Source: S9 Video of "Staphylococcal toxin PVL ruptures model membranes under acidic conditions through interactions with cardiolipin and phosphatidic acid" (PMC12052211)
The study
The authors examine how the pore-forming toxin PVL of Staphylococcus aureus acts on human macrophages, using purified toxin, model membranes, gene knockouts and live imaging of infected cells.

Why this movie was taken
It is the drug-treated half of a pair; the other half has the solvent DMSO instead. Wild-type THP-1 macrophages (a human monocyte line differentiated with PMA) received bafilomycin A1 (100 nM), which blocks acidification of lysosomes, then wild-type USA300 bacteria expressing a red fluorescent protein (DsRed), 10 per macrophage. By the methods, after 30 min cells were washed, given lysostaphin for 40 min to remove bacteria outside cells, washed again and imaged. Red: bacteria. Blue: Draq7, a DNA dye that enters cells whose plasma membrane has failed. Grey: bright-field. One panel, widefield, 10x objective, no scale bar. The printed clock runs 00:00 to 09:30, read as h:min; the caption says a frame every 15 min, the methods 30 min.

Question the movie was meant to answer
When lysosome acidification is blocked, what happens to the bacteria and to the macrophages over the following hours?

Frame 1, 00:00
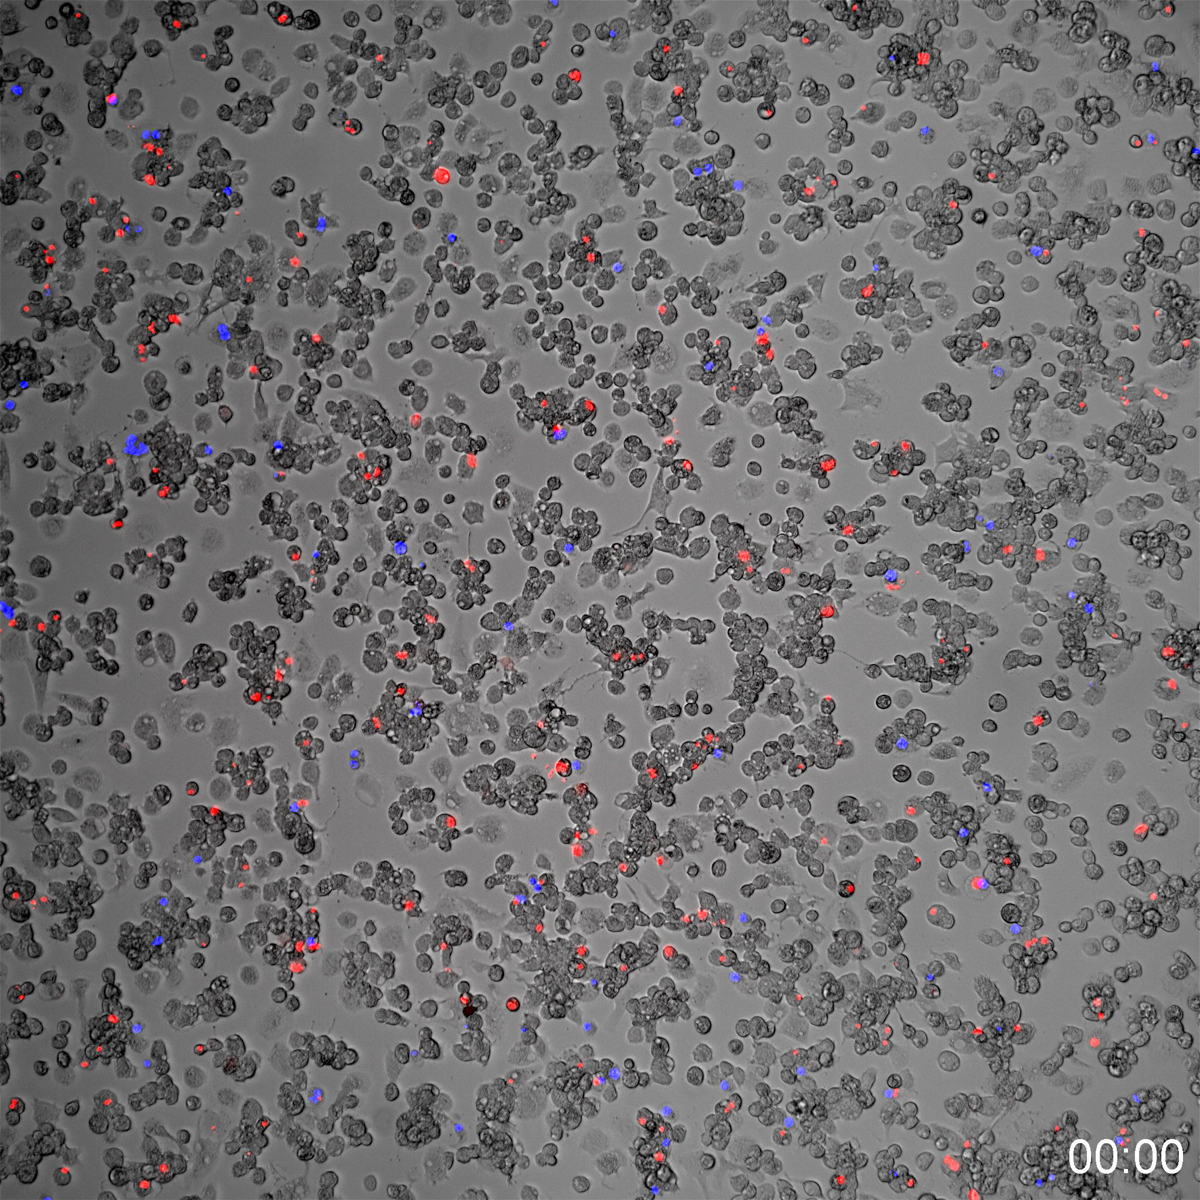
THP-1 macrophages engulf *S. aureus* into phagosomes, which normally fuse with lysosomes while the V-ATPase proton pump acidifies them and activates acid-dependent enzymes. USA300 often survives this, and in other work an acidic phagosome can even favour its replication and virulence gene expression. Bafilomycin blocks the pump, so the experiment separates two possibilities: without acid, bacteria may escape killing and multiply, or they may lose a condition they need to grow and to damage the host with toxins such as PVL.

At clock zero, at least 70 minutes after bacteria were added, infection is established but uneven. DsRed marks compact bacterial clusters lying over a minority of macrophages, often one or a few per cell, while many neighbours have no detectable bacteria. Lysostaphin should have removed most outside bacteria, so these are probably intracellular, although this resolution cannot place them in phagosomes. Most macrophages exclude Draq7, so their plasma membranes are intact; many are rounded and clumped, while a few are spread with long processes. The scattered Draq7-positive nuclei mostly lie apart from the DsRed clusters, with occasional overlaps, so this early death probably reflects differentiation, drug or handling at least as much as infection. It is the baseline for judging later death.

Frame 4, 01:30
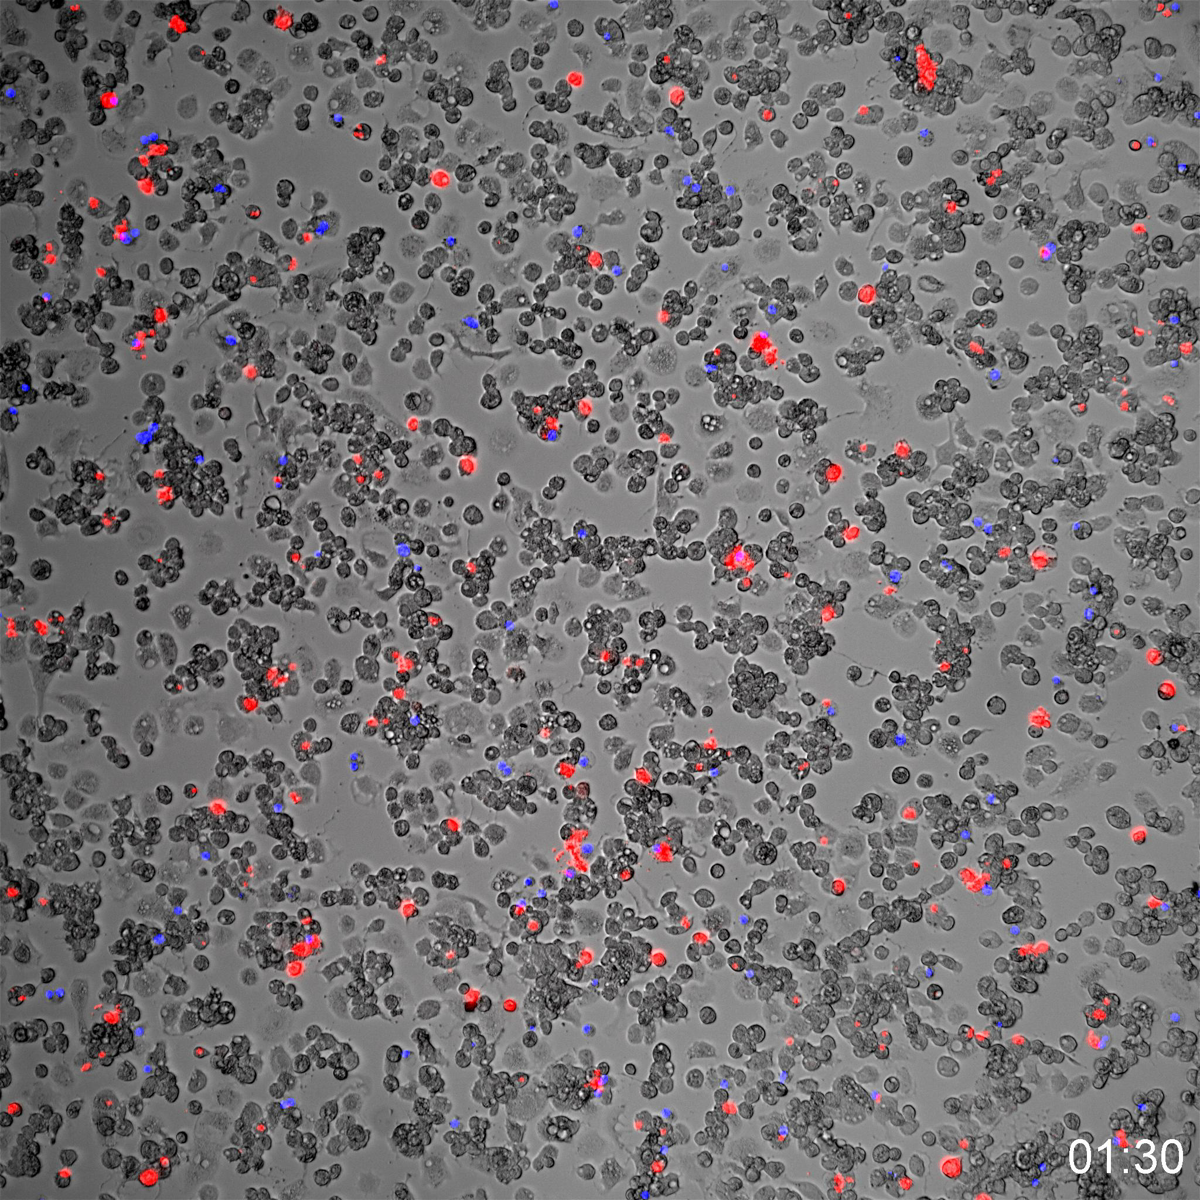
Some of the bacteria are multiplying despite bafilomycin, so if the drug has blocked acidification as intended, acid is not strictly required for their early growth. DsRed clusters enlarge and brighten mainly at sites already infected, and some now fill most of a rounded macrophage, while other foci stay small. Three doublings could fit into 90 minutes in good conditions. DsRed maturation or focus could add brightness, but neither readily explains the ragged, expanding colonies.

Host death is still local. In one clump, the bacterial mass expands by 01:00 and Draq7 appears within it only by 01:30, so growth preceded detectable membrane failure there. Another macrophage was already Draq7-positive at the start, and bacteria scatter around it before forming a larger patch, probably growing from its remains after lysostaphin was washed away. Most macrophages still exclude Draq7. Whether bafilomycin slows growth or killing requires the DMSO movie, and PVL's role is not tested here.

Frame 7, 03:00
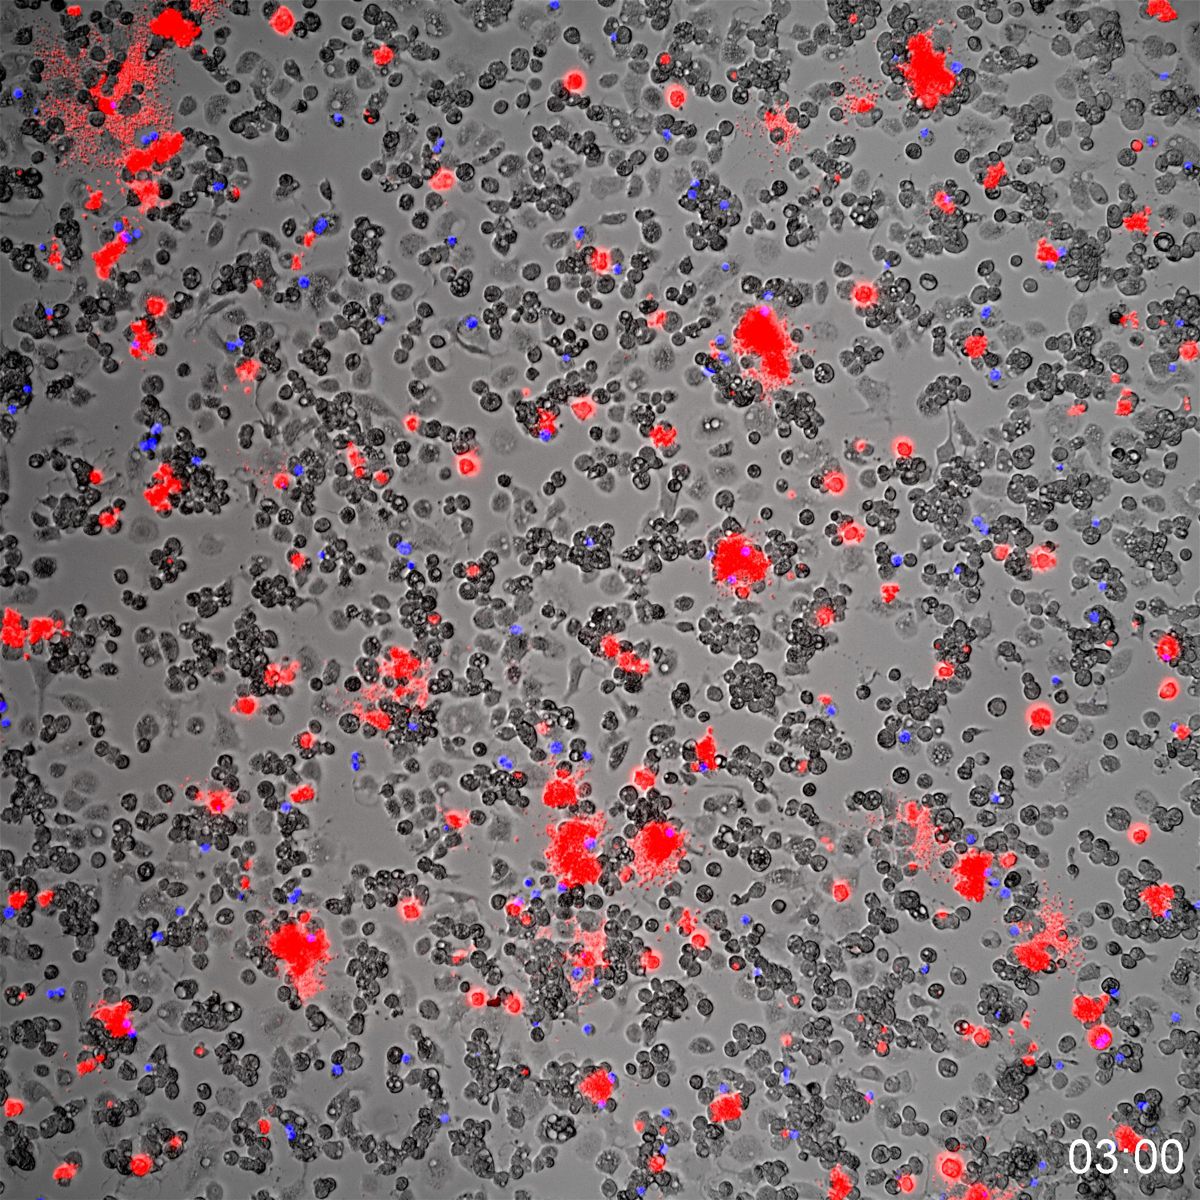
Bacterial growth has split into two modes. Where macrophages had already lost membrane integrity, as several Draq7-positive nuclei inside DsRed clusters showed at 01:30, the bacteria overrun the remains and form dense masses several cells wide, fringed with single bacteria or small groups. Near one such cell they scatter into a broad cloud, mostly after 02:00. These bacteria are probably growing outside cells, with lysostaphin gone, so their growth no longer tests phagosomal acid. A few loose patches show no clear Draq7, perhaps because bright DsRed hides it or the dead cell has come apart.

Many other infected macrophages stay round, filled with DsRed, little enlarged and Draq7-negative. Their membranes are holding despite a heavy load; bacterial growth inside may be limited by space, nutrients or the drug. Draq7 rises little overall, and most neighbours beside large colonies exclude it, so bacterial expansion is outpacing host death and any secreted toxins have not yet caused widespread membrane failure.

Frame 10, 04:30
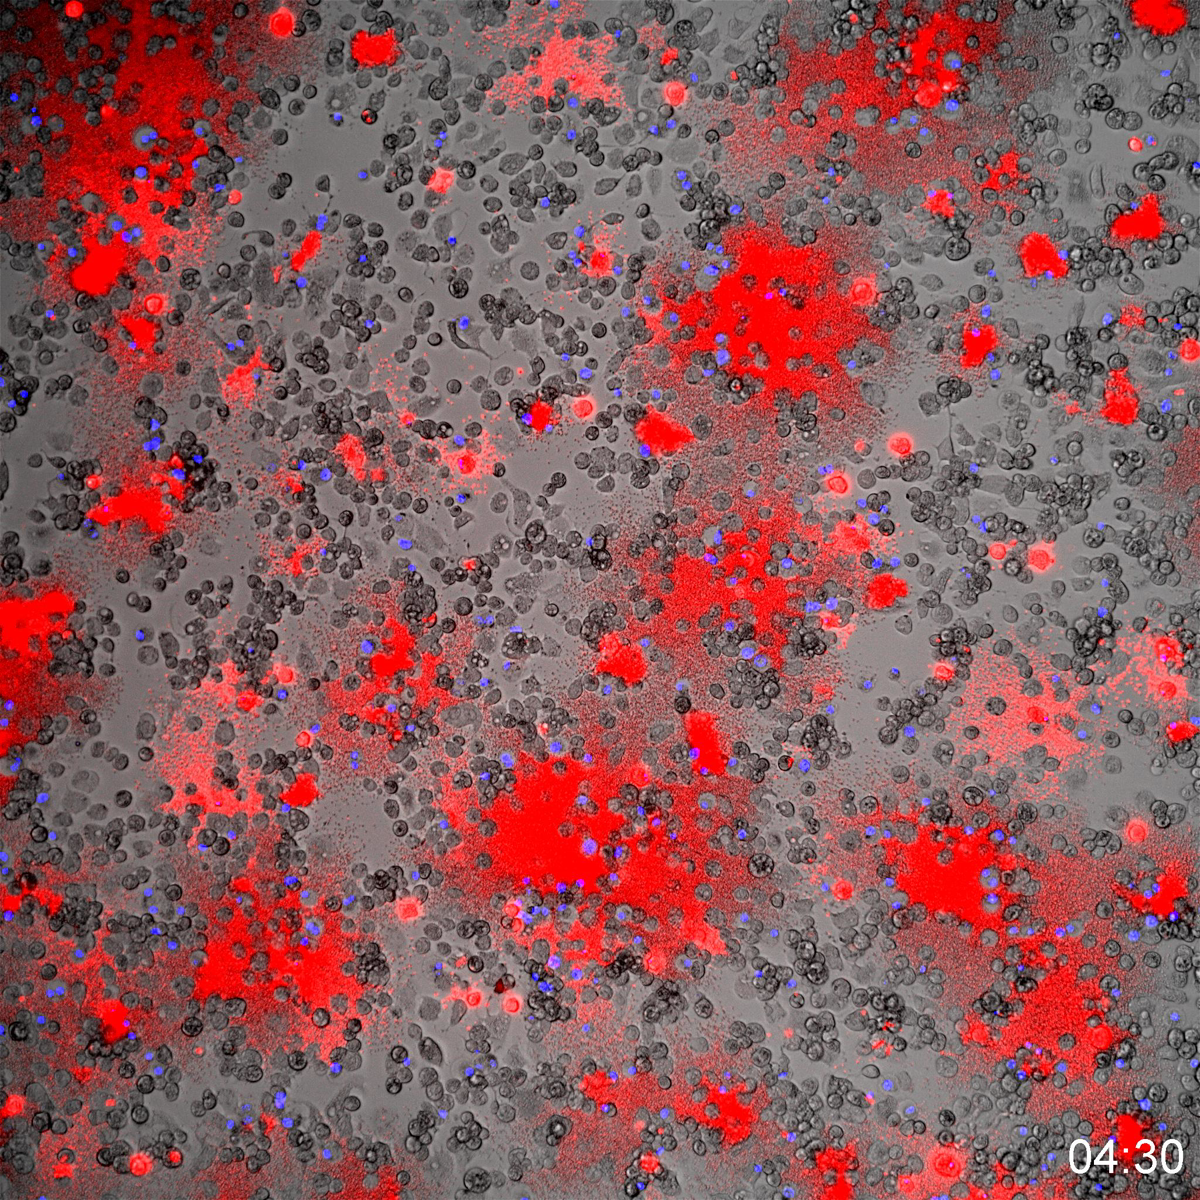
Bacteria are now spreading between the macrophages as well as growing on dead ones. Until 04:00 they mostly form denser masses with widening fringes; by 04:30 the fringes have merged into carpets, and the area under DsRed doubles from about a quarter to half of the field in 30 minutes. One fast doubling could almost supply that, but *S. aureus* cannot swim, and several dense masses start to thin as the carpets appear, so loosened bacteria are probably also drifting and resettling. Many macrophages remain as dark gaps in the carpet, surrounded but not visibly filled.

Some of the round, DsRed-filled macrophages were a stage before escape, so the two modes I described at 03:00 are partly sequential. Two that excluded Draq7 at 03:00 lose their outline by 03:30, and in both a small Draq7-positive nucleus appears in that same half hour as bacteria spill out. Membrane failure therefore accompanies release in these cells, although the interval cannot show which came first. Others still hold, so release is unsynchronized.

Draq7-positive nuclei more than double, from about 145 to 330, most of the rise after 03:30 and partly among macrophages around the colonies, perhaps through secreted toxins. That is still only about one macrophage in seven, so most surrounded cells exclude the dye. Bafilomycin has not prevented escape; whether it delays it needs the DMSO movie.

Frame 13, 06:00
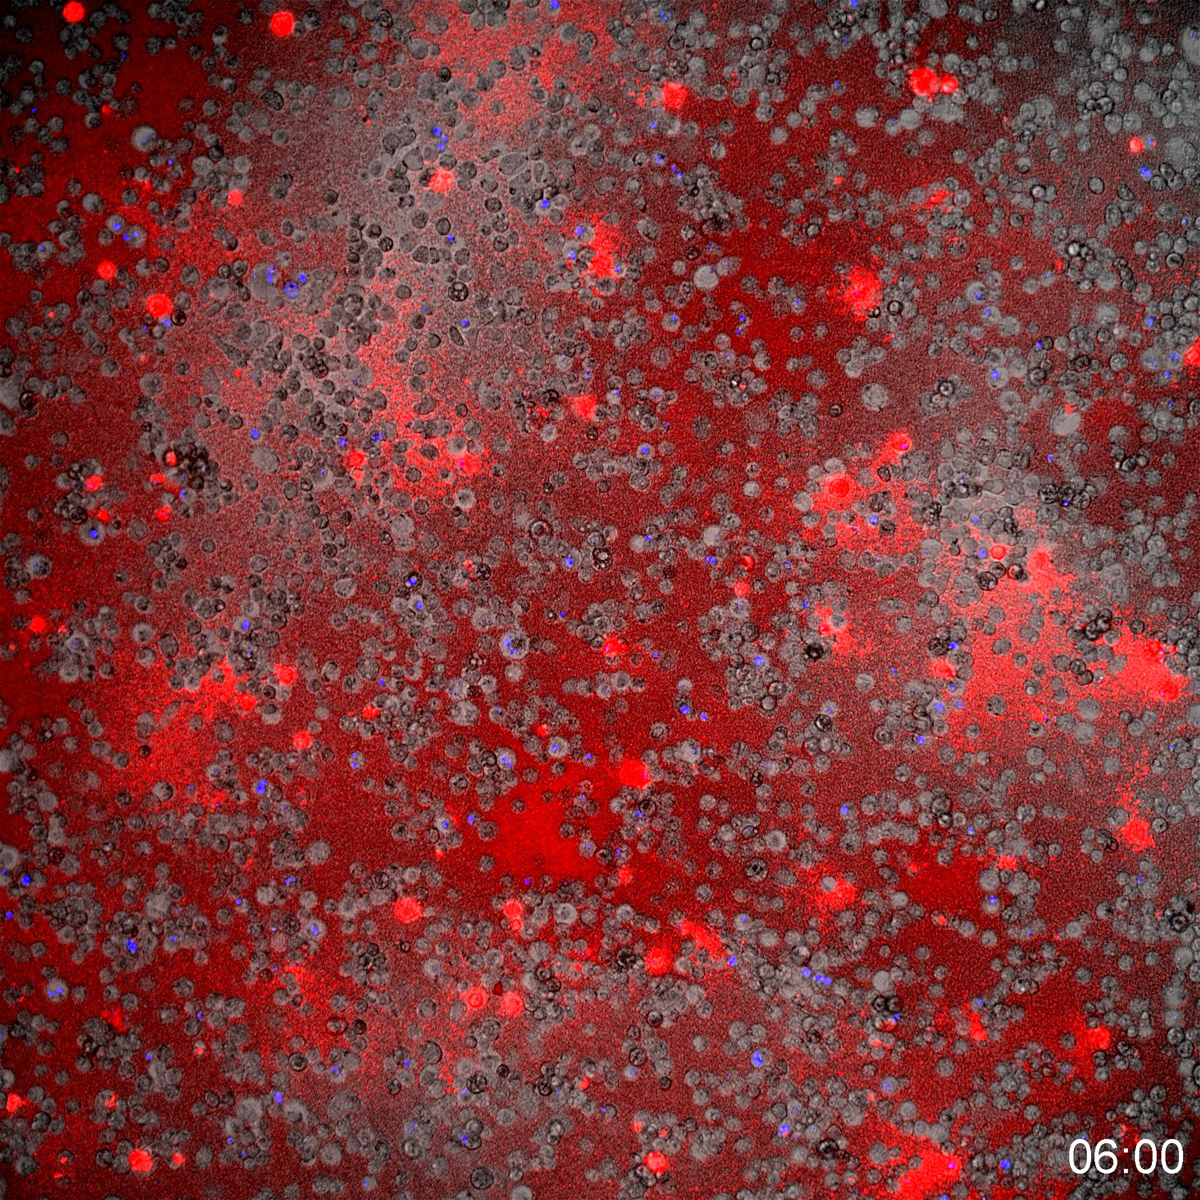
The bacteria have overrun the culture, and the macrophages now look widely damaged even though Draq7 marks few of them. The carpets expand fastest between 04:30 and 05:30, from about half to over four fifths of the field, then slow as free space runs out. Release continues: one round, DsRed-filled macrophage gives way to a diffuse bacterial cloud by 05:30, while a few others stay compact. Old dense colonies lose much of their DsRed by 05:00, and most also become more transparent in bright-field, so bacteria are probably dispersing from them; oxygen depletion, which slows DsRed maturation, could add to it.

Spread macrophages with processes largely disappear, and many cells become pale, rounded discs, some swollen. Secreted pore-forming toxins, PVL among them, could cause this, as could starvation or acidification of the medium; the darker bacterial background exaggerates the paleness. Draq7-positive nuclei hold at their peak of about 330 until 05:00, then fall to about 180 by 06:00. Most nuclei stained at 04:30 have lost detectable dye, and the nuclei that keep it shrink and dim. Dead cells do not regain intact membranes and clear the dye, so bacterial nuclease may be degrading their DNA, or bacteria may be masking the signal or taking up dye. Excluding Draq7 no longer proves that a macrophage is intact.

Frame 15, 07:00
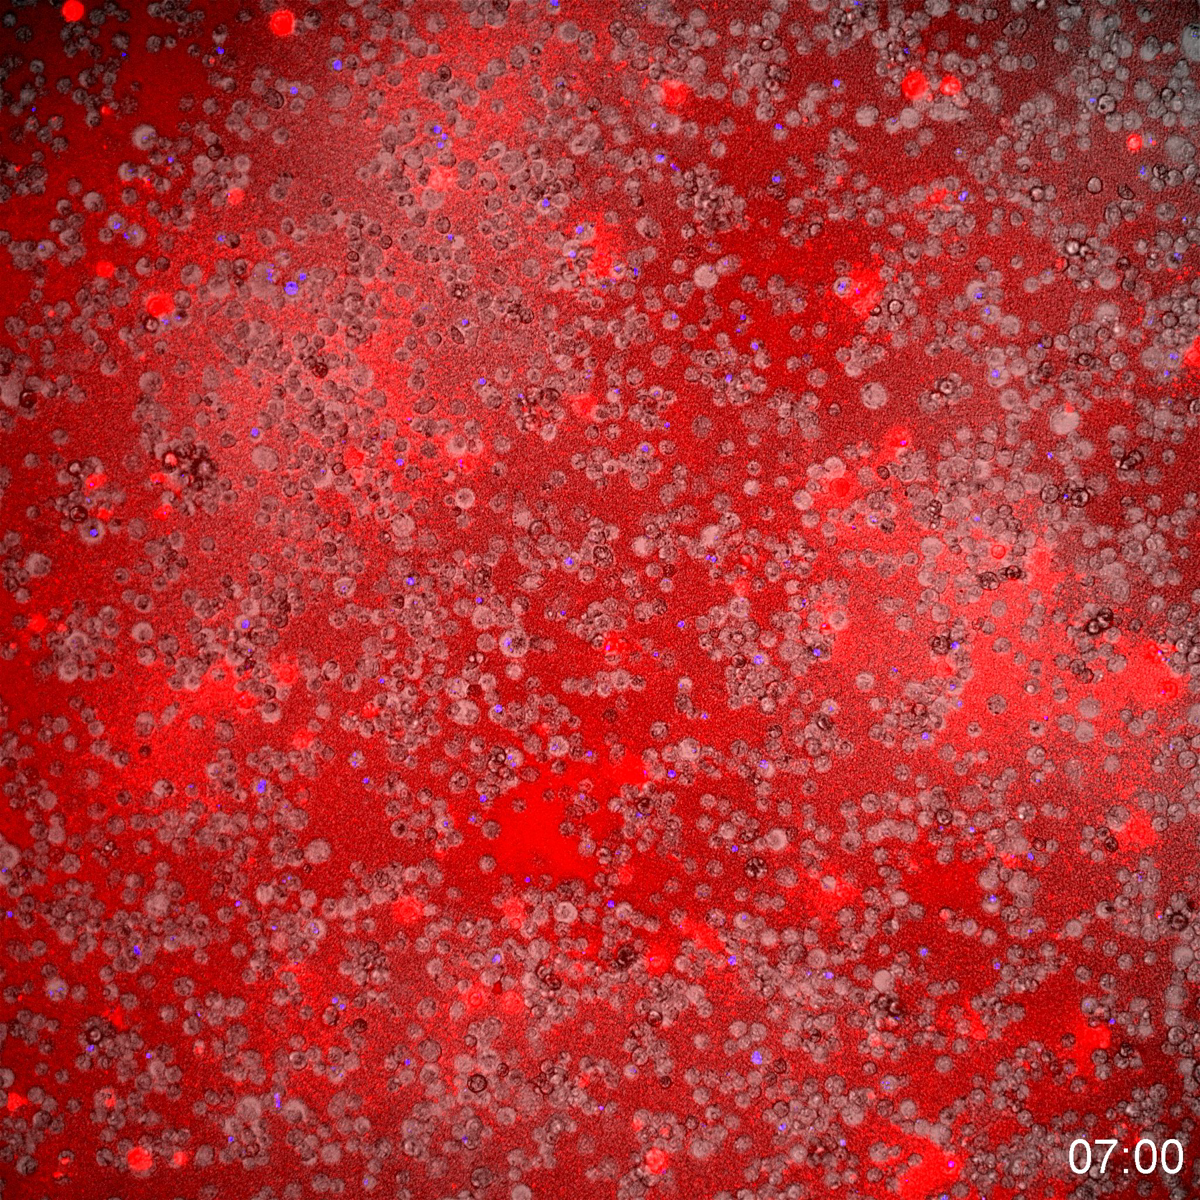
The bacteria are still accumulating, so the lull I inferred at 06:00 was not a plateau. DsRed rises steadily through 06:30 to 07:00, the gaps left in the carpet fill in, and most old colonies and several round, DsRed-filled macrophages blend into their surroundings. With little open surface left, the bacteria are probably thickening the layer or growing in suspension; DsRed also tints the macrophage discs, which could be out-of-focus light from bacteria above or below them. DsRed made earlier and still maturing could add brightness without new division.

The macrophages in the last lightly colonized patch, still dark and partly angular at 06:00, become paler, rounder and grainier, like those elsewhere. Damage therefore follows the bacterial front, consistent with secreted toxins or exhausted, acidified medium. Most discs barely move and are probably dead or dying, yet Draq7 remains in small, scattered spots, so it still does not register this damage. A few compact, DsRed-filled macrophages persist.

